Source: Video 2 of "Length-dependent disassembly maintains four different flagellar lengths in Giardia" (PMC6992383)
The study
Giardia has eight flagella in four pairs (anterior, posteriolateral, caudal, ventral) of different lengths. Each axoneme runs from a basal body through the cytoplasm, without a surrounding membrane, to a flagellar pore, where it leaves the cell as a membrane-bound flagellum. The authors use live imaging and modelling to study intraflagellar transport (IFT) and length control.

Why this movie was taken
It is one of the photobleaching (FRAP) experiments on IFT proteins. Live trophozoites express IFT81, an IFT-B protein, tagged with mNeonGreen at its native locus. They are attached to a dish, held in low-melt agarose at 37°C and filmed by spinning-disc confocal. The left posteriolateral cytoplasmic axoneme was bleached with a 488 nm laser; which of the cells in view was bleached is not stated. Single panel, shown with inverted contrast (dark appears to be signal). One frame per second, played at 10x; the clock gives time post-bleach, 00:00 to 01:59 min. Scale bar 5 µm.

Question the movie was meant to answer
What happens to the IFT81 signal in a bleached stretch of cytoplasmic axoneme over time, and if it changes, how fast and from which direction?

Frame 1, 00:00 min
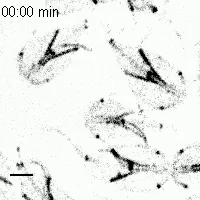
Each Giardia trophozoite builds eight flagella, and each axoneme crosses the cytoplasm unsheathed before leaving through a flagellar pore. In membrane-bound flagella generally, kinesin-2 carries IFT trains, including IFT-B proteins such as IFT81, to the tip with building material, and dynein returns them. Along Giardia's cytoplasmic stretch no membrane separates the axoneme from the cytosol, so IFT81 could travel along it or bind from the surrounding pool. Bleaching tests this: refilling from the basal-body end, from the pore end, or evenly along the length would point to different supply routes.

At time zero, IFT81 is concentrated on axonemes over a sparse cytoplasmic haze. Several cells show a strong V, probably the two posteriolateral axonemes diverging toward their pores. The dense knot where the arms part probably marks the ventral flagellar pores, and the paired spots on the cell margins probably mark anterior pores, sites where IFT proteins gather.

No axoneme shows the blank stretch, with label on both sides, that a focused bleach should leave. The middle cell has one faint arm and the upper-right cell one thinner arm, but focus, tilt or real asymmetry could explain both. This first image may therefore still show the cells before the bleach.

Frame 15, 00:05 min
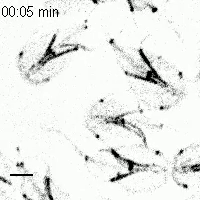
Two IFT81 pools vanish within the first second, and only these two, so this is probably the bleach itself. In the upper-left cell, the outer 1.5 µm or so of one posteriolateral axoneme, including its pore end, goes blank with a sharp edge while the rest of the arm is unchanged. In the bottom cell, one presumed anterior pore spot falls to about 6% of its starting signal, while the opposite spot stays level. Focus or tilt would not erase two small spots and spare everything around them. Both lie at pores, not on the cytoplasmic stretch the description names.

Little has returned by five seconds: the bottom cell's pore is still below a tenth of its starting level, and the upper-left axoneme's cut edge has not advanced.

The middle cell's faint arm and the upper-right cell's thin arm do not change beyond noise, so neither shows a bleach in this movie.

The lower-left cell's flagellum is curved at first, straightens by two seconds and bends again at three, as in beating.

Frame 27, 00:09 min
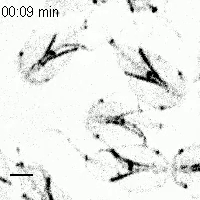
IFT81 begins to return to both blanked pores. The bottom cell's anterior pore rises to roughly an eighth of its starting signal by six to nine seconds. In the upper-left cell, a faint spot reappears at the posteriolateral pore, beyond a stretch that stays dim, while the cut edge of the axoneme behind it has not moved outward. The pore is therefore regaining IFT81 without a dense front creeping along the axoneme, probably because protein arriving from elsewhere is held there.

Freely diffusing protein should cross a few micrometres of cytosol within seconds, so recovery this partial suggests that delivery or binding at the pore is limiting, not simple access.

The middle cell's faint arm and the upper-right cell's thin arm stay within their noise, with no front from either end.

The lower-left cell's flagellum swings from straight to curved beyond its dense axoneme, consistent with continued beating and not with IFT81 redistribution.

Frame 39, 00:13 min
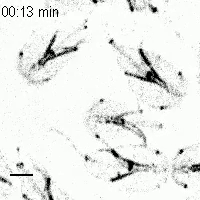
The blanked pores keep regaining IFT81. By 13 seconds the bottom cell's anterior pore holds about a sixth of its starting signal and is again a discrete spot, while its opposite pore stays level. The upper-left cell's posteriolateral pore has regained about a fifth, still separated from the intact axoneme by a dim stretch. Return to the same small sites means the pore keeps capturing new IFT81 rather than holding one fixed store.

The middle cell's faint arm and the upper-right cell's thin arm show no gain beyond frame-to-frame noise.

In the upper-left cell, a thin, IFT81-bearing flagellum, probably a ventral one, holds an arched shape until 12 seconds, then by 13 seconds lies along the other posteriolateral axoneme with its outer part bent the other way. Dynein-driven bending would explain this shift. That axoneme looks thicker there because the two overlap, not because it loaded more IFT81. In attached Giardia, ventral flagella beat at about 9 Hz (PMC3150270), so one image per second cannot follow the beat itself.

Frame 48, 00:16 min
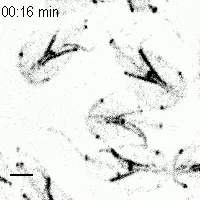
IFT81 continues to collect at the blanked pores. At 14 to 16 seconds the bottom cell's anterior pore is near a fifth of its starting signal and the upper-left cell's posteriolateral pore near a quarter. The sharp edge of the upper-left axoneme stays where the bleach left it, so IFT81 is not returning as a dense front from the basal-body side.

The middle cell's faint arm breaks and rejoins, but its mean signal does not rise; this is noise on a sparse axoneme. The speck just beyond its outer spot at 15 seconds lies along a faint thread present there since the start, probably the emerging flagellum, so a passing IFT train need not be invoked.

In the upper-left cell, the presumed ventral flagellum lies against the other axoneme through 15 seconds, then arches away by 16 seconds, its outer part now wavy. Its return to an arch supports repeated bending, and the axoneme beneath looks thin again, confirming that overlap caused the thickening.

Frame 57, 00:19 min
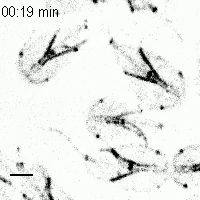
Recovery at the pores is steady but partial: the bottom cell's anterior pore has about 23% of its starting IFT81 signal by 19 seconds. The upper-left cell's posteriolateral pore is at a similar level but has stopped rising over these few seconds. If that difference holds, the two pore types may differ in how fast they exchange IFT81 or in how much of it is replaceable.

The middle cell's faint arm and the upper-right cell's thin arm keep their levels. The speck beside the middle cell's outer spot recurs at 16 to 18 seconds without travelling, as expected for a stationary part of the emerging flagellum.

The upper-left cell's presumed ventral flagellum moved again: by 17 seconds its wavy outer part had become a short, straight segment angled away from the axoneme, and it held roughly that pose to 19 seconds. This fits continued bending, with part probably out of focus, not loss of IFT81.

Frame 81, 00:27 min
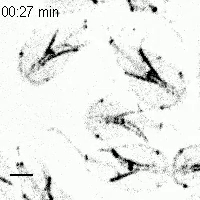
The bottom cell's anterior pore continues to regain IFT81, reaching about 28% of its starting signal through 27 seconds. The upper-left cell's posteriolateral pore is also a small spot at a quarter to a third of its starting level, with the stretch just inside it still dim. Both pores are refilling in place.

The middle cell's faint arm flickers without net gain, and the upper-right cell's thin arm keeps about 60% of its partner's signal. These are stable differences between axonemes, not refilling.

In the upper-left cell, the presumed ventral flagellum keeps bending: it lies close to the posteriolateral axoneme at 21 seconds, separates by 23 seconds, arches with its end turned down at 26 seconds and lifts the end again at 27. The axoneme beneath holds its position, apart from a slight curve, and the dense spot at its end persists. Flagellar motion therefore reshapes the IFT81 pattern within a second, while exchange at the pores takes tens of seconds.

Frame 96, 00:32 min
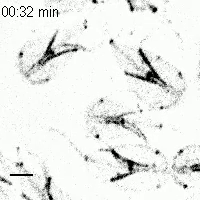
IFT81 at the bottom cell's anterior pore reaches about a third of its starting signal by 32 seconds and is still rising. The upper-left cell's posteriolateral pore does not exceed its earlier level of about a quarter, so it may be near the limit of what exchanges on this time scale.

The middle cell's faint arm and the upper-right cell's thin arm remain level. The middle cell's other arm has two strands, probably an axoneme with a ventral flagellum alongside. These have drawn together since the first seconds, and the arm's signal has fallen by about a seventh. A flagellum shifting out of focus explains that better than unloading of IFT81.

In the upper-left cell, the presumed ventral flagellum keeps a shallow arch, but its outer part still swings, turning up at 29 seconds and down at 31. By 32 seconds the arch meets a thin tail beyond the dense axoneme end, which may be its own continuation or the emerging posteriolateral flagellum.

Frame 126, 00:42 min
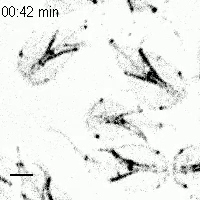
The bottom cell's anterior pore holds about a third of its starting IFT81 signal by 42 seconds, and the gain has slowed. The opposite pore of that cell dims by about a fifth over the same seconds, so a focus change that brightens both pores cannot explain the recovery. The upper-left cell's posteriolateral pore remains a faint spot at about 30%, with the axoneme's cut edge unmoved.

The middle cell's faint arm broadens in single frames without a lasting rise, and the upper-right cell's thin arm also stays level, so IFT81 is not visibly accumulating on either.

The membrane-bound flagella keep moving: beyond the lower-left cell's dense axoneme, the flagellum curves sideways at 34 to 35 seconds and 37 seconds, is straighter at 38, bends at 39, straightens at 40 and is bent again by 41 to 42 seconds. This back-and-forth supports continued beating, with the underlying axoneme staying in place.

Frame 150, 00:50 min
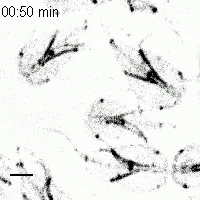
IFT81 at the bottom cell's anterior pore pauses at about a third of its starting signal between 43 and 50 seconds. The upper-left cell's posteriolateral pore is equally steady, near 30%. Protein is still missing from both sites, so part of each pool exchanges slowly or not at all so far.

The blanked axoneme end and the blanked pore lie on the same anatomical side of their cells: the right if the cells are seen from the dorsal side, the left if from the ventral side.

The middle cell's faint arm and the upper-right cell's thin arm show no net change.

Beyond the upper-right cell's dense axoneme, a thin curved flagellum is clearer at 50 seconds, probably bending into focus. Its appearance without any change in the axoneme behind it argues against IFT81 loading.

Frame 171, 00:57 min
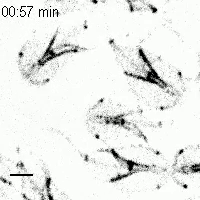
The bottom cell's anterior pore gains IFT81 again, to about 40% of its starting signal by 57 seconds, while its opposite pore has not brightened. The upper-left cell's posteriolateral pore stays near a quarter. The anterior pore now clearly outpaces the posteriolateral one, which could mean faster supply, a larger replaceable pool, or simply that the upper-left bleach also removed protein from the axoneme feeding its pore.

The middle cell's faint arm and the upper-right cell's thin arm still show no gain.

By 57 seconds, short strands beside the presumed anterior pore spots are clearer in the middle and far-right cells. Because separate cells change together, a slight focus shift exposing the anterior axonemes is likelier than coordinated loading.

The flagella keep moving: in the upper-left cell, the presumed ventral flagellum settles into a smoother arch meeting the posteriolateral axoneme's end, with a longer tail beyond. The curved flagellum beyond the upper-right cell's dense axoneme has largely faded, supporting bending through focus.

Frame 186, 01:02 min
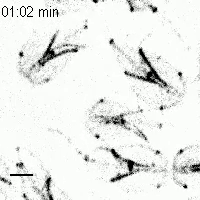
IFT81 at the bottom cell's anterior pore reaches about 44% of its starting signal by 62 seconds, a spot now readily seen opposite its partner. The upper-left cell's posteriolateral pore stays near a quarter, with a dim stretch between it and the intact axoneme.

The middle cell's faint arm looks more continuous at 60 to 61 seconds, but the gain is no larger than its usual flicker, and its anterior pore spot also softens and sharpens around this time, so focus is varying. The upper-right cell's thin arm stays below its partner.

The arcs from the anterior pore spots are clearer in the far-right and bottom cells, probably anterior axonemes coming into better focus. In the bottom cell, the arc on the recovering side could also be carrying IFT81 toward that pore, but no particle can be followed along it.

The flagella keep bending over these steady axonemes: the upper-left cell's presumed ventral flagellum straightens near 59 seconds, then arches clear of the axoneme's end by 62 seconds. The curved flagellum beyond the upper-right cell's dense axoneme reappears, again fitting motion through focus.

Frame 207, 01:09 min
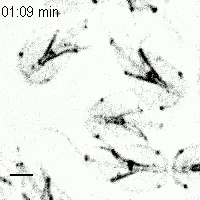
Refilling of the bottom cell's anterior pore slows: IFT81 stands at about 45% of its starting signal through 69 seconds, hardly above the previous few seconds. The upper-left cell's posteriolateral pore remains a faint spot at about a quarter. In both, much of the lost pool has not been replaced after more than a minute.

The middle cell's faint arm looks fuller on its inner half from 65 seconds, but its other arm also becomes more continuous near the knot and the outer stretch has not risen, so focus is the likelier cause. The upper-right cell's thin arm is level.

In the upper-left cell, the presumed ventral flagellum holds its arch to about 67 seconds, then by 69 seconds mainly a short dense piece remains in view, probably because part bent out of focus. The tail beyond the axoneme's dense end persists, so it could belong to either the ventral flagellum or the emerging posteriolateral one.

The bottom cell's flagellum straightens beyond its dense axoneme, again showing bending without redistribution of the axonemal IFT81.

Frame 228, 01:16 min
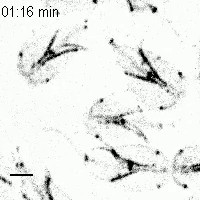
IFT81 at the bottom cell's anterior pore edges up to nearly half of its starting signal by 76 seconds, approaching a level close to steady. The upper-left cell's posteriolateral pore stays near a quarter. The remaining deficit suggests an IFT81 fraction held at each pore for longer than a minute, although bleaching may also have destroyed part of the local supply.

The middle cell's faint arm and the upper-right cell's thin arm gain nothing. Even the dense axonemes look slightly thinner at 76 seconds, while the anterior arcs sharpen in the middle and far-right cells. A small focus shift probably explains both, rather than IFT81 moving between axonemes.

In the upper-left cell, the presumed ventral flagellum lengthens back into an arch from 70 seconds. By 72 to 76 seconds it sweeps as one continuous curve past the posteriolateral axoneme's end into the tail, so the tail is probably its own outer part. The lower-left cell's flagellum curves sideways at 70 seconds and again at 72 to 73 seconds, then looks straighter by 76 seconds, consistent with continued beating while its axoneme stays put.

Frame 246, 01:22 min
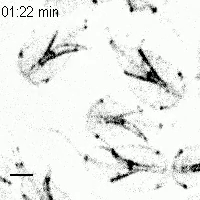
IFT81 at the bottom cell's anterior pore holds at about half of its starting signal through 82 seconds, while the upper-left cell's posteriolateral pore stays near a quarter. No dense front has left the cut edge of that axoneme. The middle cell's faint arm and the upper-right cell's thin arm are unchanged.

The anterior axonemes are more traceable by 82 seconds. In both upper cells, a thin IFT81 line leads forward from the basal-body region toward arcs that reach anterior pore spots. This supports my reading of those arcs as cytoplasmic axonemes, brought out by a small focus shift, and shows the route by which an anterior pore could be supplied.

The upper-right cell's tail-end spot, probably a caudal pore, softens from 80 seconds, and a faint thread lies beyond it at 81 to 82 seconds. IFT81 could be entering the flagellum, but bending or focus is likelier, since no particle is seen crossing. In the upper-left cell, the presumed ventral flagellum holds its arch, now traceable back toward the knot, which fits emergence there, while its outer end turns up and then down.

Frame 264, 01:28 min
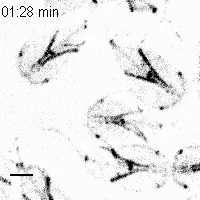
IFT81 at the bottom cell's anterior pore stands at about half of its starting signal at 83 to 88 seconds, so most of its exchange appears to be over. The upper-left cell's posteriolateral pore fluctuates between a quarter and a third, with no lasting gain.

The middle cell's faint arm looks continuous from 84 to 88 seconds, but its signal is within the range already reached before. It gives no sign of refilling. The upper-right cell's thin arm keeps its deficit.

The thread beyond that cell's presumed caudal pore is much fainter after 83 seconds, favouring bending or focus over IFT81 entry.

Flagella still move much faster than IFT81 exchanges. The lower-left cell's flagellum is bent sideways into an arc by 86 seconds and stays bent. The upper-left cell's presumed ventral flagellum turns wavy by 87 seconds, its outer end lifted off the axoneme's tip at 88 seconds.

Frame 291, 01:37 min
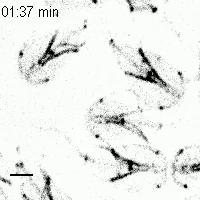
The blanked pores have reached a near-steady state. IFT81 at the bottom cell's anterior pore is about half of its starting signal, and at the upper-left cell's posteriolateral pore about a fifth to a quarter, with no trend through 97 seconds.

The middle cell's faint arm firms and thins within this interval and ends no stronger, so its continuity reflects noise and small focus changes. The upper-right cell's thin arm is continuous but still below its partner, with no front from either end.

The lower-left cell's flagellum alternates: bent sideways to 89 seconds, straighter at 91 to 92, bent again at 95 and straighter at 97, while its axoneme stays put. This supports repeated beating, sampled too coarsely to give a rate. In the upper-left cell, the presumed ventral flagellum keeps its arch, but its outer end turns down at 90 seconds and up again from 91, another shape change without visible IFT81 loading.

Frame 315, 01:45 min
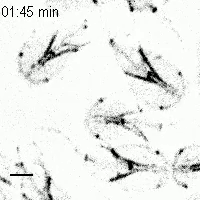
IFT81 at the two blanked pores stays level: about half of the starting signal at the bottom cell's anterior pore and about a fifth to a quarter at the upper-left cell's posteriolateral pore at 98 to 105 seconds. The dim stretch just inside the posteriolateral pore persists.

The middle cell's faint arm is slightly weaker than before, and the sharpening of its outer spot at 105 seconds without any gain in the arm points to focus. The upper-right cell's thin arm is no closer to its partner.

The flagella keep bending. The lower-left cell's flagellum curves sideways at 99 seconds, slants at 100 to 101, is curved again at 102, and by 105 seconds a longer, slanted thread is visible beyond the axoneme. In the upper-left cell, the presumed ventral flagellum's arch runs close to the axoneme's end, with its tail turned up by 102 to 105 seconds. Where they meet, the ventral and posteriolateral flagella cannot be separated in single frames.

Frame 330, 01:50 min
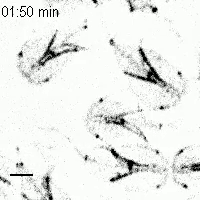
IFT81 at the blanked pores stays on its plateau, slightly under half of its starting signal at the bottom cell's anterior pore and about a quarter at the upper-left cell's posteriolateral pore by 110 seconds. The middle cell's faint arm and the upper-right cell's thin arm gain nothing.

The bottom cell shows how unevenly IFT81 is spread. It is dense at the presumed caudal pore, while a faint S-shaped thread, probably a caudal flagellum, runs roughly 12 µm beyond it and nearly holds its shape. That fits protein gathering at the pore with sparse traffic beyond, though no single train can be followed.

Other flagella bend quickly. The lower-left cell's forms a long curve at 107 seconds, then only a short stub is in view by 108. The upper-left cell's tail turns sharply down at 107 and 109 seconds, continuing the ventral flagellum's arch. At 109 seconds two strands lie beyond the bottom cell's dense axoneme, one bent aside and one leading to the middle cell's anterior pore spot. The latter may be the middle cell's anterior flagellum, so some bending I credited to the bottom cell may reflect overlap.

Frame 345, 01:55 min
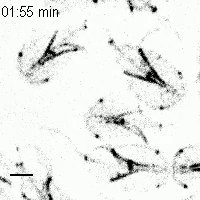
IFT81 at the blanked pores remains incomplete at 115 seconds: about 44% of the starting signal at the bottom cell's anterior pore, and about a quarter at the upper-left cell's posteriolateral pore. Neither is rising now. Slow imaging bleaching and small focus changes probably explain the slight recent decline at the anterior pore better than renewed loss of bound protein. The middle cell's faint arm and the upper-right cell's thin arm are level.

The bottom cell's presumed caudal flagellum nearly keeps its S shape. Sparse specks change along it between seconds, but none can be followed, so IFT trains remain only a possibility.

The membrane-bound flagella keep bending. The strand beyond the bottom cell's dense axoneme stays joined to that axoneme's end and curves clear of the middle cell's pore spot, so it is probably the bottom cell's own flagellum, easing my overlap concern. By 115 seconds, the upper-right cell's flagellum reappears as a wide arc beyond its unchanged dense axoneme, and the lower-left cell's flagellum is a long, slanted thread.

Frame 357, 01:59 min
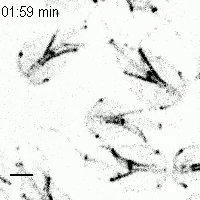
IFT81 recovery ends partial at both blanked pores. At 119 seconds the bottom cell's anterior pore holds about 43% of its starting signal, after rising with a half-time near 23 seconds and levelling. The upper-left cell's posteriolateral pore holds about a fifth, reached within the first 20 seconds or so, and the cut edge of its axoneme has not advanced. The pores therefore capture new IFT81 continuously, but part of each pool turns over slowly or was not resupplied.

The middle cell's faint arm looks even at 119 seconds, yet its mean signal is no higher than at the start, so it did not refill. The upper-right cell's thin arm also ends no closer to its partner. Both are stable differences between axonemes.

In the upper-left cell, the tail bends sharply away at 117 seconds; by 119 the presumed ventral flagellum runs straight past the axoneme's end, with no separate tail. This supports the tail being the ventral flagellum's own outer part.

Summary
Giardia keeps a large pool of IFT81 on the cytoplasmic part of its axonemes and in dense spots at the presumed flagellar pores, over a sparse cytosolic haze. In other flagella, IFT-B carries building material outward. Here, much of the visible pool lies on unsheathed axonemes and at pores, before the membrane-bound flagellum begins.

Two pore pools were erased between 00:00 and 00:01, while other pore spots and the rest of the affected arm kept their signal. The upper-left cell lost the outer 1.5 µm or so of one posteriolateral axoneme with its pore, and the bottom cell lost about 94% of one anterior pore spot. Both then recovered in part. The anterior pore rose to 13% of its starting signal by 00:09, 28% by 00:27, 44% by 01:02 and about half by 01:28, then levelled. At the posteriolateral pore a faint spot returned within about five seconds and levelled near a quarter by 00:20, while the cut edge of the axoneme did not advance. The middle cell's faint arm and the upper-right cell's thin arm showed no recovery.

The membrane-bound flagella moved much faster. The upper-left cell's presumed ventral flagellum changed pose within a second, and the lower-left cell's flagellum repeatedly bent and straightened. These movements, probably dynein-driven, occurred while the axonemes behind them stayed nearly fixed.

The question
This movie answers the question for pores, not for a stretch of cytoplasmic axoneme. The two bleached sites match the caption of the paper's Video 1 (posteriolateral pore in the top-left cell, anterior pore in the bottom-right cell), so the captions or files of Videos 1 and 2 have probably been exchanged.

Here IFT81 returns over tens of seconds and incompletely. The anterior pore's half-time is about 23 seconds, with a plateau near half; the posteriolateral pore levels sooner and lower. For comparison, basal-body IFT pools in Chlamydomonas recover within 3 to 10 seconds, typically to more than 60% (PMC5451262). At the posteriolateral pore, signal reappeared at the pore itself beyond a stretch that stayed dim. This argues against a dense front advancing along the axoneme, but sparse transport along it, capture from the cytosol and return from the flagellum all remain possible.

The file supplied as Video 1 does show a bleached stretch of a posteriolateral cytoplasmic axoneme. Its signal fell to about a quarter and reached about 45% in 20 to 30 seconds, with a half-time of roughly 18 seconds. It refilled in place without a sharp travelling front, and the basal-body side gained more over the first 90 seconds than the pore side. That is one axoneme, so local exchange or diffusion is possible and direction is not settled. Repeats with faster imaging and longer pre-bleach records are needed.

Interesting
1. The upper-right cell's paired axonemes carry unequal IFT81 throughout, the thin arm holding about 60% of its partner's signal. Neither was bleached in this recording. Axoneme age could contribute, since Giardia flagella mature over successive divisions (PMC8422661), but tilt could also explain it. Confidence: high that it is stable, low about the cause. Test: compare pairs in unbleached z-stacks with an age marker.

2. The two bleached pores recover differently, to about a half and a quarter. Pore types may differ in exchange, or the larger upper-left bleach may have removed IFT81 from the axoneme supplying its pore. Confidence: moderate for the difference, low for the cause, with one pore of each kind. Test: bleach equal areas at many pores of all four flagellar pairs.

3. One unbleached anterior pore spot in the upper-left cell gained about 60% over the two minutes. Slow tilt probably explains it, and a similar change could inflate recovery at a bleached pore; in the bottom cell, the arc leading to the recovering pore also brightened while the opposite arc did not. Tilt or delivery along that axoneme could explain this. Confidence: high for the gain, low for the cause. Test: volumetric imaging with a second, unbleached axoneme marker.

